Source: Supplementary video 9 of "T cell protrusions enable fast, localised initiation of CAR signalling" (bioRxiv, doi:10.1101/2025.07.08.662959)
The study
The authors put a HER2-specific chimeric antigen receptor (CAR) into Jurkat T cells (human), add them to HER2-positive SK-BR-3 breast cancer cells, and film how signalling proteins are arranged on the T cell membrane, in actin-rich protrusions and on the main cell body.

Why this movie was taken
It tests a truncated CAR that has the HER2-binding domain, a transmembrane domain and GFP but no signalling domains. The Jurkat cells also carry CD45, a large surface phosphatase, Halo-tagged at its own gene (dye JFX650). SK-BR-3 cells are stained with CellMask Orange. Live confocal, one three-colour merged panel, 37 °C. Colours are not stated; probably magenta is the SK-BR-3 cell, cyan CD45 and yellow the truncated CAR (cyan and yellow less certain). The printed clock (min:s) runs from 00:00 to 03:56, 4 s per frame. No scale bar; acquired at 70 nm per pixel, so about 21 µm wide if not resized.

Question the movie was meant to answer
How, if at all, do CD45, the truncated CAR and the T cell membrane shape change over time when the T cell and target cell meet, and where?

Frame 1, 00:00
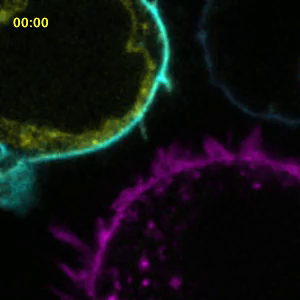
A Jurkat T cell faces an SK-BR-3 cancer cell, and they have not yet touched in this optical section: a gap of a few micrometres separates the cell bodies, and about a micrometre the nearest protrusions. In T cells generally, Lck phosphorylates receptor tails and the abundant, bulky phosphatase CD45 opposes this; where receptor-ligand binding holds membranes close, CD45 tends to be excluded, favouring signalling. This CAR can bind HER2 but has no signalling tail, so the experiment asks whether binding alone can gather CAR, displace CD45 and reshape the membrane.

At rest, CD45 lines the T cell surface almost continuously, including two short protrusions on the side near the target and a broad, ruffle-like fold, with no obvious gap. The signal assigned to the CAR lies mostly inside, in the thin cytoplasm around a large dark nucleus, probably in the ER and secretory pathway; its slight overlap with the membrane suggests a smaller surface pool, which would be the part able to bind HER2. The SK-BR-3 cell bristles with membrane projections, and its CellMask-positive puncta are probably endocytosed membrane. A neighbouring cell with faint surface signal and little CAR is probably another, dimmer Jurkat cell.

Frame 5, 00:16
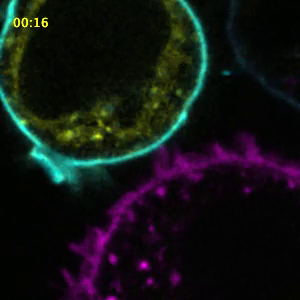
The Jurkat cell has drifted about 2 to 3 µm along the stationary SK-BR-3 cell, and from about 00:08 its surface has met the tip of an SK-BR-3 projection. The dim neighbour shifts the same way, so the loosely attached cells are probably being carried or rolled more than crawling. At the touching point CD45 still runs unbroken and no CAR gathers, so any binding is too small or too recent to show at this resolution.

The T cell surface is remodelling before any broad contact. Its CD45-coated fold opens at 00:04 into a thin sheet with a spiky edge, probably an actin-driven lamella, then appears narrower and more edge-on. Finger-like protrusions appear and vanish within one or two frames, through fast actin turnover or by swinging out of the optical section; an isolated CD45 spot beside the cell is probably one cut across. CAR puncta now cluster beside the nucleus, probably Golgi or endosomes brought into view as the cell turns, rather than new trafficking.

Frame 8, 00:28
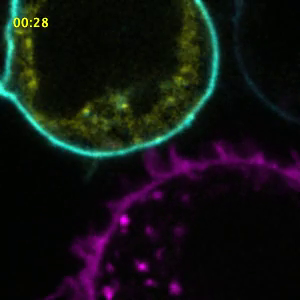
The Jurkat cell takes in its large fold while its link to the cancer cell stays limited to projection tips. The CD45-coated fold lies almost flat against the cell by 00:20 and is gone by 00:24. Actin turnover probably lets it collapse, although slight rolling could also carry it out of the section. A short protrusion left near that site at 00:24 looks relatively rich in CAR, and a faint, thin one follows at 00:28. This hints that some CAR reaches protrusions, but both are too dim to show that CD45 is depleted there.

The cell shifts by just under a micrometre, yet SK-BR-3 projections still reach its surface, perhaps tethering it weakly. CD45 remains continuous there; a slight CAR-like tint in the membrane at 00:28 is too faint to call clustering. The isolated CD45 spot becomes a forked filament at 00:20, supporting a sectioned protrusion. On the side away from the target, the membrane now angles outward, perhaps at another protrusion's base.

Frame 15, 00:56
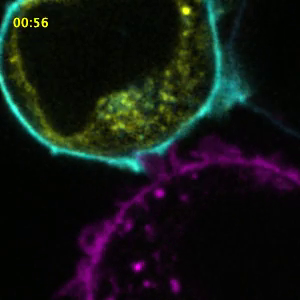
The Jurkat cell goes back to extending membrane, now at two sites. By 00:48 a CD45-coated sheet fills the gap to its dim neighbour and broadens through 00:56, while a short CD45-rich protrusion appears where the SK-BR-3 projections touch and lengthens along their side. Actin polymerisation probably drives both. Because the larger sheet faces the neighbour rather than the cancer cell, it argues for general exploration, not a HER2-triggered response.

The SK-BR-3 projection now sits in a notch between the new protrusion and the cell body. From about 00:40 CD45 is roughly a third dimmer at this touching point than on either side, and by 00:56 it is at about half, although no CAR has gathered. Close apposition may therefore begin to displace CD45 before CAR clusters. Nearby membrane that touches nothing dims as much by 00:56, however, so obliquely cut membrane could also explain it.

On the opposite side, the angled membrane rounds off by 00:52, so it was a transient bend. Internal CAR, with some CD45, forms a denser mass in the nuclear indentation, probably Golgi or endosomes; slight rotation may contribute. SK-BR-3 ruffles too: one projection curls into a ring, possibly a macropinocytic cup.

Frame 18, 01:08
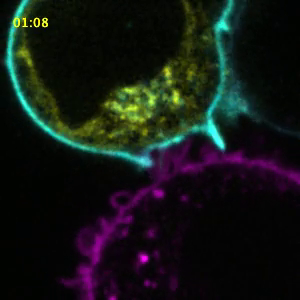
The Jurkat cell sends a second finger toward the cancer cell. A CD45-rich spike buds at 01:00 from its corner near the dim neighbour and is about 2 µm long by 01:08, its tip at or very near the SK-BR-3 membrane. Growth of roughly 0.2 µm/s fits rapid actin polymerisation, though tilting into the section could add apparent length. CD45 coats it to the tip without visible CAR enrichment, so reaching the target has not detectably sorted the two proteins.

Between this spike and the earlier protrusion, the T cell surface changes from convex to slightly concave around the SK-BR-3 ruffles. Outgrowth at both edges, or local pushing by the ruffles, could cause this. CD45 dips to under half of its flanks beside the touching SK-BR-3 projection at 01:04 and partly recovers by 01:08. A steep fold in the notch could do this as well as exclusion, since free membrane near the spike is also dim.

The CD45-positive sheet between the Jurkat cell and its neighbour is several times brighter than the neighbour's own outline, so it is probably a Jurkat lamella lying against that cell. SK-BR-3 forms another ring-shaped ruffle away from the contact, suggesting ongoing activity independent of this contact.

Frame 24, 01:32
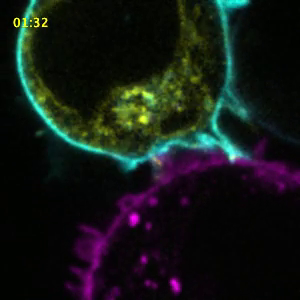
The truncated CAR starts to gather where the Jurkat cell touches the cancer cell. The spike near the dim neighbour reaches the SK-BR-3 membrane; by 01:24 its tip carries over twice the CAR signal of free membrane, while CD45 there begins to fall below the level on the shaft, and by 01:32 the tip splays along the target. A faint CAR spot also appears beneath the other protrusion by 01:20 and brightens into a streak by 01:32, with very little CD45 beside it. HER2 binding probably traps diffusing CAR without needing signalling tails. CD45 remains clear at the spike tip, so the two contacts differ in how far CD45 has left.

Between these contacts, the T cell membrane arches over the SK-BR-3 ruffles, which fill much of the gap. CD45 still lines this arch and thickens near the spike's base, probably through membrane folding.

A third CD45-rich finger grows to nearly 2 µm toward the neighbour, and the sheet facing that cell narrows to a point still rooted on the Jurkat edge, so protrusion is not confined to the target. The internal CAR mass becomes rounder, probably through Golgi or endosome rearrangement or rotation.

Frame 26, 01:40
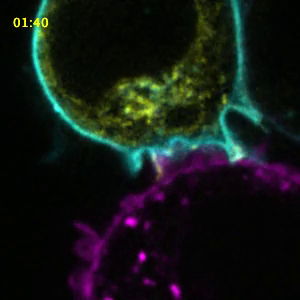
The Jurkat cell now seems held by CAR-containing contacts, and one of them is poor in CD45. The warm-tinted streaks resolve by 01:36 into a thin bridge nearly 2 µm long to the SK-BR-3 membrane, where CAR is over twice its free-membrane level but CD45 only about a quarter. The short finger beside it, not touching the target in this section, stays CD45-rich without visible CAR. A thin bridge should dim both proteins, so CAR rising as CD45 falls points to real sorting: HER2 binding probably concentrates CAR and excludes CD45 without signalling domains. The CAR and a faint CD45-lined shaft suggest that the bridge is at least partly T cell membrane, with SK-BR-3 membrane alongside.

The T cell body shifts about 1 µm, but the bridge's lower end and the spike's foot barely move, which supports adhesion. The finger's tip also stays nearly still, so much of its apparent growth comes from the body lifting away.

The spike's foot broadens and whitens, probably as CAR joins CD45 and CellMask there, and small pale spots dot the arch. CD45 persists at both sites, so any exclusion is local.

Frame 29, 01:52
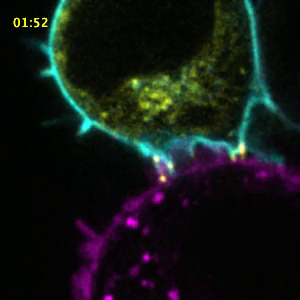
The truncated CAR is now condensing into bright puncta where the Jurkat cell is anchored. The streak along the bridge brightens into a spot at its SK-BR-3 end by 01:44, and two more spots flank its upper part by 01:48. The spike's whitish foot resolves by 01:52 into two warm-coloured puncta. In the bridge-end spot and the spike-foot puncta, CD45 is down to about a third of the free-membrane level or less, strengthening the case for local exclusion, whereas the two spots nearer the cell body keep more than half. HER2 binding probably traps diffusing CAR, and tight membrane apposition leaves little room for bulky CD45; signalling tails appear unnecessary for the clustering. Puncta this small limit certainty.

The T cell body moves another micrometre or so while these feet barely shift, and the spike pivots about its foot, as expected for adhesion. The unattached finger shortens into a CD45-rich stub.

On the free surface, new short protrusions carry CD45 without visible CAR enrichment, so protrusion alone does not gather CAR. CD45 also still lines most of the arch between the anchors.

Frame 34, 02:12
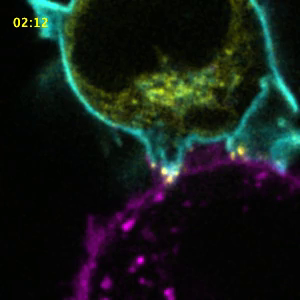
The Jurkat cell is turning its thin bridge into a broader foot while spreading a new sheet over the cancer cell beyond its other anchor. From about 02:00, CD45-lined membrane extends along the bridge as a funnel of two or three fingers converging on the SK-BR-3 surface, probably actin-driven, though the drifting body may also stretch it. CAR puncta gather at its base. CD45 there is about half the free-membrane level and lines the shafts more clearly, so exclusion is incomplete or too fine to resolve.

At the other anchor, CAR puncta stretch into two short streaks by 02:00 to 02:08, then sit beside the CD45-lined edge as the body moves nearly another micrometre. These spots hold only about a quarter to a third of free-membrane CD45, suggesting that HER2-bound CAR holds thin tethers, or possibly detached fragments. Beyond them, a CD45-rich lamella with a rounded edge advances along SK-BR-3 and its tip meets the target by 02:12, still without clear CAR enrichment, so contact again precedes clustering or is too loose for it.

Far from the target, a small finger widens into a CD45-rich sheet about 2 µm long without visible CAR, while the lower free stub retracts. Exploration thus continues, but CAR accumulates only at target contacts.

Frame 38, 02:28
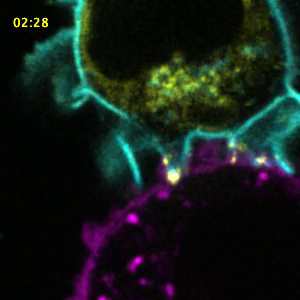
The Jurkat cell tightens one anchor while throwing out large exploratory sheets around it. The CAR puncta at the main foot merge into one compact bright spot by 02:16 to 02:20. The spot barely moves while the cell body shifts about 1 µm, consistent with HER2-bound CAR packing together at an adhesion. CD45 lines the membrane down to the spot and stays at roughly half its free-membrane level within it, no lower than at 02:12, so packing CAR more tightly has not yet cleared more CD45. Under the lamella beyond the other anchor, another CAR-containing spot appears on the SK-BR-3 surface by 02:24.

Beside the foot, a faint CD45-positive veil grows and, by 02:28, shows a sharp edge nearly 4 µm long, its tip at or close to the target. A second sheet spreads and folds from the free side. Both are probably actin-driven lamellae, partly turning into the section, and neither visibly gathers CAR. CD45 also fades along the body where the veil attaches, but that membrane is away from the target, so oblique geometry explains it better than exclusion.

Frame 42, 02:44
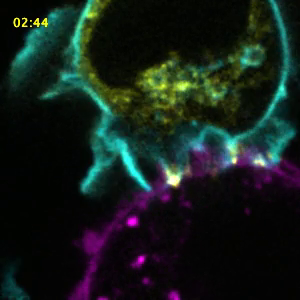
The Jurkat cell holds its CAR-rich anchors in place while its exploratory membrane folds around them. The main foot stays put for 16 s, and the small CAR punctum above it draws in until the two form one V-shaped cluster by 02:40 to 02:44, consistent with HER2-bound CAR packing together without signalling tails. Its near-white core still leaves CD45 exclusion there unresolved.

The veil joins the cell body more clearly and splits into two CD45-rich edges: one tip creeps along the SK-BR-3 membrane, the other sharpens in free space by 02:44. Neither gathers visible CAR, so brief or loose contact seems insufficient, or this sheet carries little CAR.

Between the anchors, the arch narrows and CD45 now overlaps CellMask at its sides, suggesting more contact, although tilted membrane would look similar. CAR brightens slightly along the right-hand tether, and the sheet beyond swings inward, its tip now beside the CAR spot. A CD45-lined ring inside the cell at 02:44 is probably a large endosome entering the section.

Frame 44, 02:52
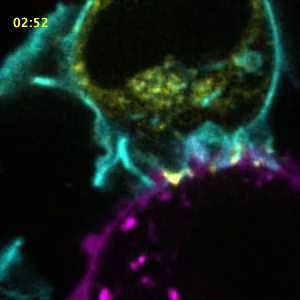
The Jurkat cell is converting its anchors from points into patches, still without CAR signalling domains. The main CAR cluster flattens and spreads along the SK-BR-3 membrane, gaining a small arm toward the other anchor, and its near-white core becomes warmer. That favours CAR packing with relatively less CD45, though CD45-lined membrane still reaches its edges. Another small CAR spot becomes clearer between the anchors. Around it, CD45 and CellMask overlap broadly and the once-crisp arch blurs into a veil, so the surfaces are probably interleaving or turning face-on. CD45 is not generally cleared there.

The cell body has reversed its drift, sliding back about half a micrometre toward its free side while the main foot holds. Recoil on the tethers is one explanation; a change in what carries the loose cell is another. The sheet beyond the other anchor shrinks, the forked veil narrows, and the large sheet on the free side spreads out of the field, still without visible CAR enrichment.

Inside, the CD45 ring sharpens, then looks more filled, consistent with a vacuole crossing the section. A CD45-rich tubule about 1.5 µm long appears near the CAR mass, probably endosomal.

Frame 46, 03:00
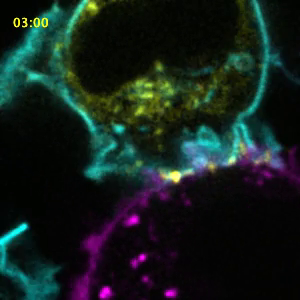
The Jurkat cell is settling onto its CAR-rich patches. The main cluster rounds into a compact spot while the body shifts nearly another micrometre, so this foot still bears load. Its core stays warm and saturated, with little visible CD45, favouring local exclusion by tight HER2 binding. Its arm toward the other anchor is paler, with CD45 or CellMask still mixed in. T cell cytoplasm now reaches almost down to the foot, which looks less like a thin tether.

At the other anchor, the tether opens by 02:56 into two CD45-lined legs straddling SK-BR-3 membrane, with CAR concentrated toward their feet. Between the anchors, CD45 and CellMask still overlap beneath folded membrane, so clearance remains patchy.

The veil's inner edge fades by 03:00 and a CD45-rich band runs sideways from its outer tip toward the contact. The sheet is probably folding or turning through the section; a small CAR spot within it is too isolated to call clustering. Inside, the CAR mass loosens into separate puncta, probably Golgi elements as the cell turns.

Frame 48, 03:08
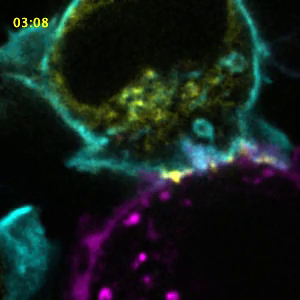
The Jurkat cell keeps its CAR-rich foot fixed while its body slides back toward its free side by about half a micrometre and sinks about as far toward the cancer cell. The main CAR cluster barely shifts and its core stays bright with little visible CD45, so HER2 binding still holds without signalling tails; settling closer gives more T cell membrane a chance to touch. The folded sheet beside it opens into a CD45-lined wedge, whose free tip moves over a micrometre outward while its lower edge straightens toward the foot. Lamella spreading or stretching by the drifting body could both explain this, and no CAR gathers along the free edge.

Between the anchors, a CD45-lined loop that touched the folded membrane at 03:00 becomes a separate ring just over 1 µm across by 03:08. It may be a macropinosome pinching inward, or an invagination still joined outside this section. CD45 and CellMask still overlap below it, so clearance stays patchy.

At the other anchor, the two legs blur as a sheet fans out beside them, while CAR remains at the base. Near the free side, a CD45-rich sheet, probably another Jurkat cell's, advances without touching the target here.

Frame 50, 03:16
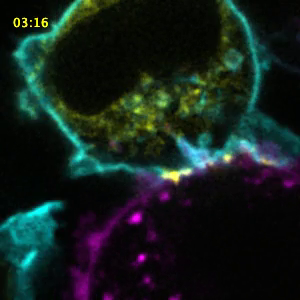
The Jurkat cell is pulling in its exploratory sheets and settling over a more continuous CAR-lined contact. CAR spots now run in an interrupted line from the fixed main foot toward the other anchor, with one between them brightening by 03:16. CD45 forms a crisp line along the free lower membrane but gives way to CAR at the foot, supporting local exclusion without signalling tails. It still persists elsewhere along the contact.

Beside the foot, the wedge shrinks to a small triangle as the body shifts toward it, so the former veil now looks continuous with the cell's lower edge. The large free-side sheet shortens into a blunt corner, probably by actin disassembly, rolling or both.

Between the anchors, the CD45–CellMask overlap sharpens into a spike pointing into the T cell, perhaps an SK-BR-3 projection sheathed by T cell membrane. The nearby CD45 ring becomes a smaller, filled spot, consistent with a shrinking vesicle or one leaving the section. The other CD45-rich cell's edge advances about 2 µm without touching the target.

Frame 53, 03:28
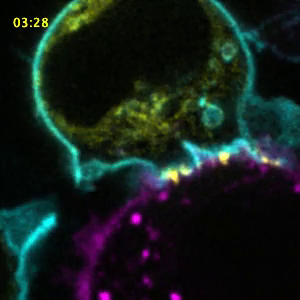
The Jurkat cell stays fixed at its CAR clusters while its free surface keeps remodelling. The main foot barely moves but now reads as two adjoining CAR puncta, and the spot between the anchors grows larger and brighter, as expected if HER2 keeps trapping diffusing CAR. CD45 is weak within the puncta but persists beside the foot and just above the middle spot, so exclusion looks punctate, although such small spots limit certainty.

Next to the foot, the lower membrane arches away from the target, while the wedge's outer edge lengthens into a CD45-rich, CAR-poor spike. The blunt free-side corner smooths away by 03:24, through retraction or rolling. The inward spike between the anchors shortens and becomes CD45-dominated, suggesting a T cell membrane fold with less SK-BR-3 membrane inside.

A CD45 ring about 1.4 µm wide appears deeper inside at 03:20 and persists. It is probably a different endosome entering the section, because the earlier ring was still shrinking near the contact at 03:16 while a CD45 haze already lay where this one appears; a move of about 1.6 µm in one frame would also be fast.

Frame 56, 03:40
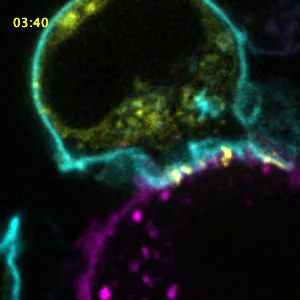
The Jurkat cell is extending CAR-rich contact on one side while keeping its main foot in place. At the anchor next to the dim neighbour, separate CAR spots join into a thin streak about 2 µm long by 03:40, and the middle cluster elongates, consistent with HER2 trapping more CAR without signalling tails. CD45 is weak along the streak's warmest part but runs just above the clusters. The main foot's core turns paler, so CD45 overlap is possible again and exclusion there remains incomplete. CD45-rich membrane also settles onto SK-BR-3 beside this foot without visible CAR; contact there may be looser or too recent.

Away from the CAR clusters, the lower spike retracts into a CD45-rich stub while a faint veil spreads under the arch, and a rounded lobe forms beside the dim neighbour. The inward fold flattens into a broad CD45-rich band. The internal CD45 ring gives way to an irregular cluster, perhaps an endosome remodelling or tilting through the section. The other CD45-rich cell loses its sheet and pulls back almost 3 µm.

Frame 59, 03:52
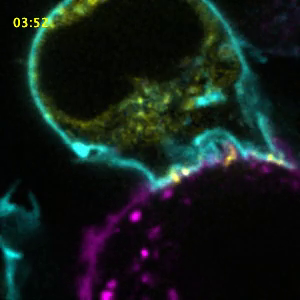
The Jurkat cell remains anchored at its CAR clusters while CD45-lined membrane between them separates into clearer folds. The main foot stays in place as two CAR puncta, with CD45 persisting at the sharp membrane corner beside them; the CAR-poor membrane there covers less of SK-BR-3, suggesting weaker attachment.

At the middle site, the blurred CD45 band resolves into a dome over CellMask-positive membrane, probably an SK-BR-3 ruffle. The CAR cluster beneath becomes a dimmer hook, about a micrometre from the dome's crest. CAR and CD45 thus occupy different places, but membrane folding as well as exclusion could separate them. Beside the dim neighbour, the rounded lobe gives way to a CD45-lined sheet that descends to the CAR streak, probably reinforcing that anchor.

On the free side, the veil's edge becomes the new lower boundary while the stub draws in by over a micrometre. Inside, the CD45 cluster becomes a rod about 2 µm long, probably an endosomal tubule. The other CD45-rich cell sends out a faint two-pronged sheet by 03:48, without touching the target here.

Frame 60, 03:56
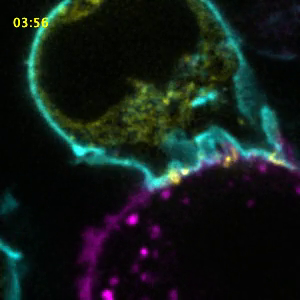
The Jurkat cell ends the movie still anchored through its CAR clusters, while CD45-lined membrane keeps folding around them. The main foot's two puncta and the streak beside the dim neighbour barely move, as expected if HER2 holds the CAR there. At the middle site, the dome sharpens into a tent and the CAR hook resolves into a spot and a short streak on CellMask-positive membrane, while CD45 lines the tent above. This keeps the two proteins apart, though folding could still explain it.

The thin CD45-lined edge reaching the streak thickens into a club nearly 3 µm long without visible CAR along its shaft, probably a lamella spreading or turning face-on. The other CD45-rich cell's two-pronged sheet shrinks to a faint patch, so off-target exploration remains transient.

Over the movie, then, binding without signalling tails appears sufficient to cluster CAR and stabilise contacts. CD45 is repeatedly low inside CAR clusters, often a third to a half of the free-membrane level, but stays high between them, so depletion is punctate and no broad cleared zone forms within four minutes. The contact also stays folded, with arches and tents, rather than flattening into a smooth synapse.

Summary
The truncated CAR can bind HER2 but cannot signal through its own tail, so this contact mainly tests adhesion and membrane mechanics. At 00:00, CD45 lines the Jurkat surface almost continuously while most CAR signal is internal. Until about 01:08 the cell drifts and extends CD45-rich sheets and fingers, some away from the target, which suggests actin-driven exploration. From 00:40 CD45 dims where an SK-BR-3 projection touches, although obliquely cut membrane could explain that. CAR first appears at target contacts at 01:20–01:24 and by 01:52 has condensed into puncta, probably because HER2 traps diffusing CAR.

From 01:36 to 02:28 the cell body moves about 2 µm along the target while its main foot slides less than 1 µm, as expected of an adhesive anchor. The body then reverses, moving back about 2 µm and settling nearly 2 µm toward the SK-BR-3 cell by 03:28 while the foot stays put. Point contacts become an interrupted CAR-lined interface, and membrane folds interleave with the target. A CAR streak forms at the second anchor by 03:40. At 03:56 CAR remains clustered, CD45-lined folds persist between clusters, and the free-side sheets have mostly retracted.

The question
Truncated CAR clearly gathers at SK-BR-3 contacts and not visibly on free protrusions (01:32, 02:28, 03:16, 03:56). CD45 is locally reduced there. It falls to about a quarter to a third of its free-membrane level in the thin bridge and tether puncta (01:40–02:00), and to roughly a third to a half in larger clusters (03:00–03:28), though the brightest cores are close to saturation. It recovers partly at 02:44 and 03:40 and stays high between clusters, so exclusion is real but punctate. CAR clustering and local CD45 exclusion therefore appear not to need CAR signalling domains. In the companion intact-CAR movie, CD45 in contact CAR puncta is also reduced, often to about half to two-thirds. CD45 may fall before CAR gathers (00:40–00:56), but this movie cannot settle that order.

Membrane shape changes from fingers and arches to a broader anchored contact, yet it remains folded at 03:56, over two and a half minutes after CAR first gathers. In another intact-CAR movie the contact flattens within about two to three minutes, so signalling may be needed for that step, although one short movie cannot show that flattening never follows. In other T cells, CD45 is excluded at tiny contacts stabilised by the adhesion protein CD2 (PMC10036606) and is scarce at microvillus tips even before contact (PMC8222282), so tight binding and protrusion geometry could both contribute. Merged colours, inferred marker identities and a single section through a single cell limit the answer.

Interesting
First, the Jurkat cytoplasm contains faint CellMask-like spots at 03:16, which might suggest nibbling of target membrane (trogocytosis). Similar spots are already inside at 00:32–00:44, before any CAR-containing contact, so free dye uptake or material acquired earlier is more likely. Genetically tagged SK-BR-3 membrane and HER2, imaged in 3D with separate channels, would test this.

Second, CD45-positive rings appear inside from 02:44, and a rod about 2 µm long by 03:52. At least two rings coexist at 03:08, one of them formed beside the folded contact. These could be macropinosomes or tubular endosomes recycling CD45 during membrane folding. That they contain CD45 is fairly likely; their origin is uncertain. Surface-only CD45 labelling, fluid-phase dextran and Rab markers would help.

Third, the internal CAR mass lies between nucleus and target from about 00:12, before any CAR clusters. It therefore probably reflects how the cell landed or rolled rather than Golgi polarisation driven by CAR binding. Golgi and centrosome markers, with HER2-negative targets as a control, would separate these.

